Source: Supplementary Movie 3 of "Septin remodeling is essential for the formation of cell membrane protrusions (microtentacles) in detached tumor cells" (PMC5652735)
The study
The authors detach cultured human cancer cells from their substrate and study microtentacles, the long, mostly microtubule-based membrane protrusions known from detached tumour cells. They test the part played by septins and their regulators, and compare microtentacles with protrusions induced by CDT, a Clostridium difficile toxin that blocks actin polymerization.

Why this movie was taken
To follow the endoplasmic reticulum (ER) in a living, detached MDA-MB-436 breast cancer cell, without CDT if this is Movie 3. Left: a relief-like transmitted-light view, probably DIC. Right: the same field in what appears to be inverted-contrast fluorescence (dark = signal), presumably an ER marker; the available text does not name it. The cell body is saturated black. Scale bar 10 µm. The clock runs from 00:00 to 00:57, unit not stated; about 20 distinct frames, so roughly 3 clock units apart.

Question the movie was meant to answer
Where is the ER signal in a detached cell, including relative to any protrusions, and does its distribution change with time?

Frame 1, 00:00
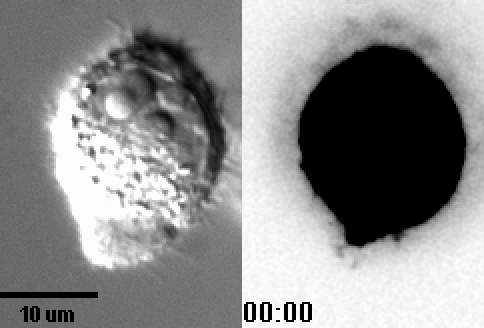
A detached MDA-MB-436 cell has lost the adhesions that kept it spread, so cortical actomyosin tension, microtubules pushing outward and the membrane now set its shape. In such cells, microtubules that escape cortical restraint can extend microtentacles. The ER is a continuous membrane network running from the nuclear envelope to the periphery. In other cells it is carried along microtubules by motors and by attachment to growing tips (PMC7090928), so the film asks whether ER enters protrusions and whether it moves.

The cell is now rounded but polarized. One half holds smooth, dome-like bodies, probably nucleoli within a large nucleus, although vacuoles are possible; the other is packed with granular organelles and ends in a blunt, smoother lobe. Fine hairs, mostly a few micrometres long, fringe the surface. Microtentacles are usually scored when longer than the cell radius (PMC4467435), which these fall short of; shape alone cannot separate short microtentacles from actin-based filopodia or retraction fibres.

The presumed ER marker fills the cell body, where saturation hides all internal organization. Strong signal stops short of the lobe's outer margin, and only small specks and short strands reach into it, so ER there is probably sparse. Most hairs carry no detectable signal, but near the opposite pole a faint, elongated patch of marker overlaps one slanting hair, which may hold ER. Other faint patches beyond that pole could be thin peripheral ER or out-of-focus light.

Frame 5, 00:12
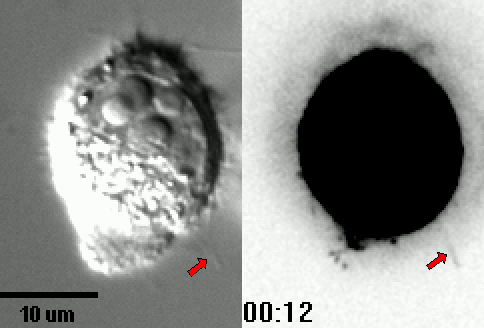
The presumed ER marker travels with at least one surface protrusion. Near the pole opposite the lobe, a faint streak of it, roughly 2 µm long, lies over a slanting hair at 00:03; streak and hair swing the same way by 00:09, and the streak merges into haze by 00:12. Signal that moves with a hair is more likely ER inside it than passing blur.

A second weak trace now lies along a slender protrusion near the granular pole. It is also roughly 2 µm long, barely above background when the authors' arrow first appears at 00:06 and clearer by 00:12, with a thin hair close by in transmitted light. ER could have been pulled in along microtubules, but the hair may simply have swung into focus, so neither growth nor ER advance is established. Most other hairs still lack detectable signal.

In the blunt lobe, the solid wedge of signal becomes ragged by 00:09 and the specks beyond it change position while the surrounding haze deepens, so a drift in depth through thin tubules explains this at least as well as ER remodelling. Cytoplasmic granules shuffle while the large smooth bodies hold their arrangement, as expected of nucleoli, though vacuoles remain possible. A long, fine hair also becomes visible beside the opposite pole by 00:12, without marker.

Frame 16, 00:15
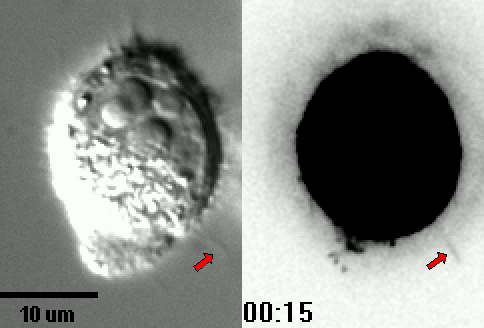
The marked protrusion keeps its weak trace of the presumed ER marker while it changes angle, so the signal probably belongs to the protrusion rather than to passing haze. The trace is now straighter, more oblique and traceable slightly closer to the cell body. The hair in transmitted light also points more outward, without matching the trace exactly, as expected if it moved between the two exposures. Such swinging suggests a free, flexible process rather than a retraction fibre held at its far end. The apparent extra length may come from the hair tilting into focus, so ER advance remains unproven, as does a microtubule core.

In the blunt lobe, the ER wedge breaks up a little further while the outlying specks stay close to their earlier places, consistent with slow local rearrangement or slight movement in depth. The long hair beside the opposite pole is no longer visible; it more likely left focus than retracted completely. The smooth bodies and granular region keep their arrangement.

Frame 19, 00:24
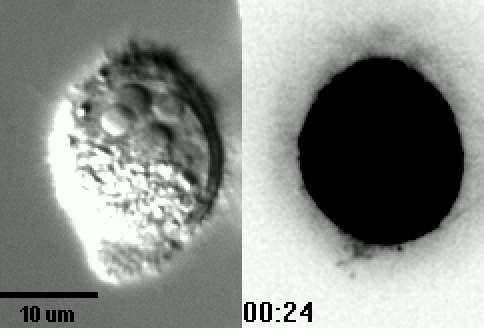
The marked protrusion keeps swinging about its base, as a flexible, free-ended process would. By 00:18 its trace of the presumed ER marker, 2–3 µm long, points more sideways, with a hair close by in transmitted light. At 00:21, when the arrow is gone, a streak of marker springs from nearly the same part of the margin but leans toward the opposite pole, and by 00:24 it is about 2 µm long. This is probably the same process, turned by roughly 100° since 00:12, although no matching hair can be picked out there, so a neighbouring protrusion or a strand just under the membrane remains possible. Passive bending by fluid flow or forces at its base could both produce such pivoting. The signal stays with the process as it turns, but no ER advance or retraction can be read from it.

In the blunt lobe, the ER wedge and outlying specks hold steady until 00:21, then turn paler and blurred by 00:24 while keeping roughly their layout. Fine parallel striations, perhaps membrane folds or aligned organelles, sharpen there in transmitted light, and the whole cell shifts by about half a micrometre. A change of depth therefore explains the fading better than ER withdrawal, and further weakens remodelling as the cause of the earlier raggedness. The smooth bodies move with the cell, keeping their arrangement.

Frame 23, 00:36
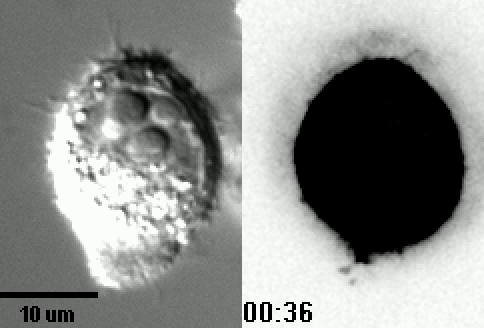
The ER keeps its overall distribution, while the cell appears to move through the focal plane. In the blunt lobe, its signal blurs further at 00:27, returns at 00:30, then condenses by 00:36 into a dark wedge with two outlying specks in nearly their earlier arrangement. This argues against the earlier fading being ER withdrawal; the wedge's filling-in need not be ER advance. The smooth bodies agree: one narrows to a bright spot as its neighbour becomes a fuller sphere, as expected of rounded structures cut at different depths.

The streak of marker on the flank has stopped pivoting. It holds its lean toward the opposite pole from 00:27, sharpens to about 2.5 µm at 00:30–00:33 and is lost by 00:36. It probably marks the same protrusion that swung earlier, but the hairs now visible beside it point in other directions, so a strand beneath the membrane cannot be excluded. By 00:33 a short ER strand appears near the opposite pole, inside a protrusion or just beneath the membrane. Long hairs also reappear there and on the far flank, supporting loss of focus earlier, and as yet carry no distinct signal. ER entry therefore seems selective, although thin tubules could escape detection.

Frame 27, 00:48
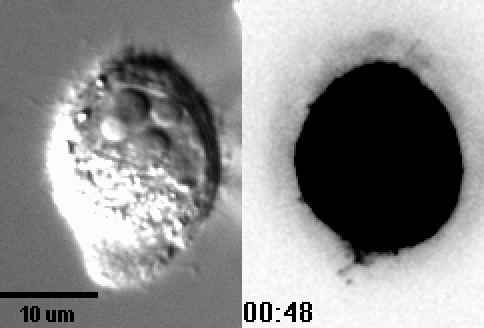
The presumed ER marker can reach well into a long protrusion: at 00:39 and 00:42 a thin line of it, about 3 µm long, rises from the pole opposite the lobe, over hairs that were already visible in transmitted light at 00:36. Line and hairs lean the same way by 00:42, so signal and protrusion move together. A microtubule core would offer a track for ER entry, but none is labelled here.

The line can no longer be followed by 00:45, while a fainter hair remains. Surface hairs are sharpest at 00:39–00:42 and soften afterwards, and the smooth bodies largely regain their 00:36 appearance, so loss of focus is the likelier cause; ER withdrawal is not excluded. By 00:48 the bright smooth body has rounded up while its lower neighbour shrinks, reversing the earlier change.

At this same depth, a patch of weaker marker opens within the saturated cell body at 00:39–00:42, over and between the upper smooth bodies. ER is absent from the inside of a nucleus, so this favours nucleoli in a nucleus, though vacuoles would exclude ER too.

In the lobe, a fine strand joins the ER wedge to the nearer outlying speck at 00:39 and again at 00:45–00:48, suggesting that the specks are visible parts of a tubule, although new extension remains possible. Another short strand persists near the opposite pole.

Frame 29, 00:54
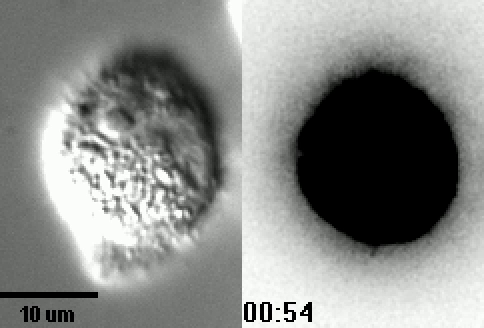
The cell is now being viewed at a markedly different depth, so the apparent loss of peripheral ER is probably not a withdrawal. By 00:51 the presumed ER marker has lost its wedge in the blunt lobe and the joining strand, with one outlying speck still in place; by 00:54 that speck and the faint patches and strand near the opposite pole are gone too. Active ER retraction would not also erase most surface hairs and three of the four large smooth bodies, as happens here. The lobe itself persists in transmitted light, so it has not been pulled in.

The remaining smooth body changes from a bright spot into a fuller sphere, then softens, while rounded and elongated organelles, perhaps including mitochondria, become distinct beside it. Granular cytoplasm therefore probably extends over or under part of the presumed nucleus. A short stub of ER marker at the lobe's base persists from 00:51, but no signal-bearing long protrusion can be followed at this depth.

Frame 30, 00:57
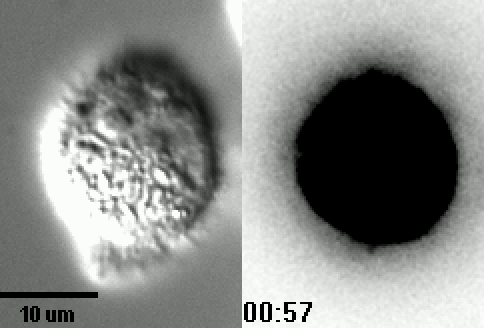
The ER signal keeps its distribution at this depth: it fills the saturated cell body and remains undetectable in most of the lobe. The short stub at the lobe's base shrinks to a small blunt bump, a change too slight to separate ER retraction from tilting or further loss of focus. A short, straight hair on the flank beside the lobe, faint at 00:54, becomes clearer. It carries no detectable marker, but haze from the cell body is now strong enough to hide thin ER, so this hair says little about whether ER enters protrusions selectively.

Larger organelles, including an oval body and a pair of bright granules, hold their relative positions while the finer threads and granules around them change appearance. Local jostling and a small further focal shift could both contribute. The last smooth body becomes less distinct, favouring some focal shift.

Overall, the film supports ER signal in a few mobile protrusions, but not a sustained redistribution; saturation leaves most rearrangement inside the cell body unseen.

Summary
A detached MDA-MB-436 cell is shaped by cortical tension, its membrane and outward-pushing microtubules. In other cells, motors and growing microtubule tips draw ER tubules outward (PMC7090928), so protrusions with a microtubule core could admit ER.

This cell stayed rounded and polarized throughout, with large smooth bodies (probably nucleoli) in one half, granular organelles in the other and a blunt lobe beyond them. The presumed ER marker filled the cell body but only sparsely entered the lobe, as a wedge and outlying specks. Most surface hairs carried no detectable marker. A faint streak swung with a hair near the opposite pole until 00:09. A second trace, marked by the authors, occupied a slender protrusion from 00:06–00:12 and swung with it through 00:18; a streak from nearly the same base, probably the same process, turned further and stayed visible until 00:33. A clearer line, about 3 µm long, followed another protrusion at 00:39–00:42. From 00:39 a fine strand intermittently linked the lobe's wedge to the nearer speck.

From 00:51 to 00:57 the peripheral ER signal, most hairs and most smooth bodies faded together. Changing depth explains this better than ER withdrawal.

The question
The movie answers this partly. The ER signal is overwhelmingly in the cell body, sparse in the lobe (00:00, 00:36) and detectable in a few protrusions. The best evidence is the matching line and hair at 00:39–00:42, supported by the streak that swings with its hair at 00:03–00:09 and the marked trace at 00:12–00:18. Many hairs appear empty, although thin tubules could escape detection. In a companion film, which by file order is the CDT-treated cell, the marker lines several protrusions about 10 µm long; here the labelled stretches reach only 2–3 µm, but one cell each, shown with different contrast, cannot establish an effect of the toxin.

Protrusions swing and carry their signal with them, and individual signals appear and disappear, but neither ER advance nor sustained redistribution is shown. The lobe's wedge and specks largely recover their layout by 00:36 after fading, and the late loss at 00:51–00:57 accompanies a depth change. Saturation hides nearly all of the interior, and no microtubule marker identifies the protrusions as microtentacles.

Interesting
1. The lobe persists with little ER (00:00–00:48). It could be a bleb or a cortex-rich domain that excludes organelles. I am fairly confident that ER is sparse, but unsure of the cause. Labelling membrane, actin, myosin and ER in unsaturated image stacks, then inhibiting myosin, would test this.

2. ER seems to enter only some protrusions, perhaps those with microtubule cores or suitable ER–microtubule attachments. Confidence is moderate for entry and low for selectivity. Co-imaging ER, tubulin and actin in three dimensions, with brief nocodazole treatment or depletion of an ER–microtubule linker, could separate these explanations from missed thin tubules.

3. The lobe's specks keep nearly the same arrangement after fading, and a strand joins the nearer one to the wedge at 00:39 and 00:45–00:48, suggesting one anchored tubule seen in pieces. Confidence is low to moderate, because new extension is possible. Fast volumetric imaging would test continuity, and photobleaching a luminal marker in one speck would show whether it refills from the cell body.

4. A patch of weaker marker opens over and between the upper smooth bodies at 00:39–00:42, as expected of a nucleus, which holds no ER inside. In the companion film a signal-poor nucleus likewise fills one half of the cell. Confidence is moderate, since vacuoles would exclude ER too. A DNA stain and a nucleolar marker would settle it.

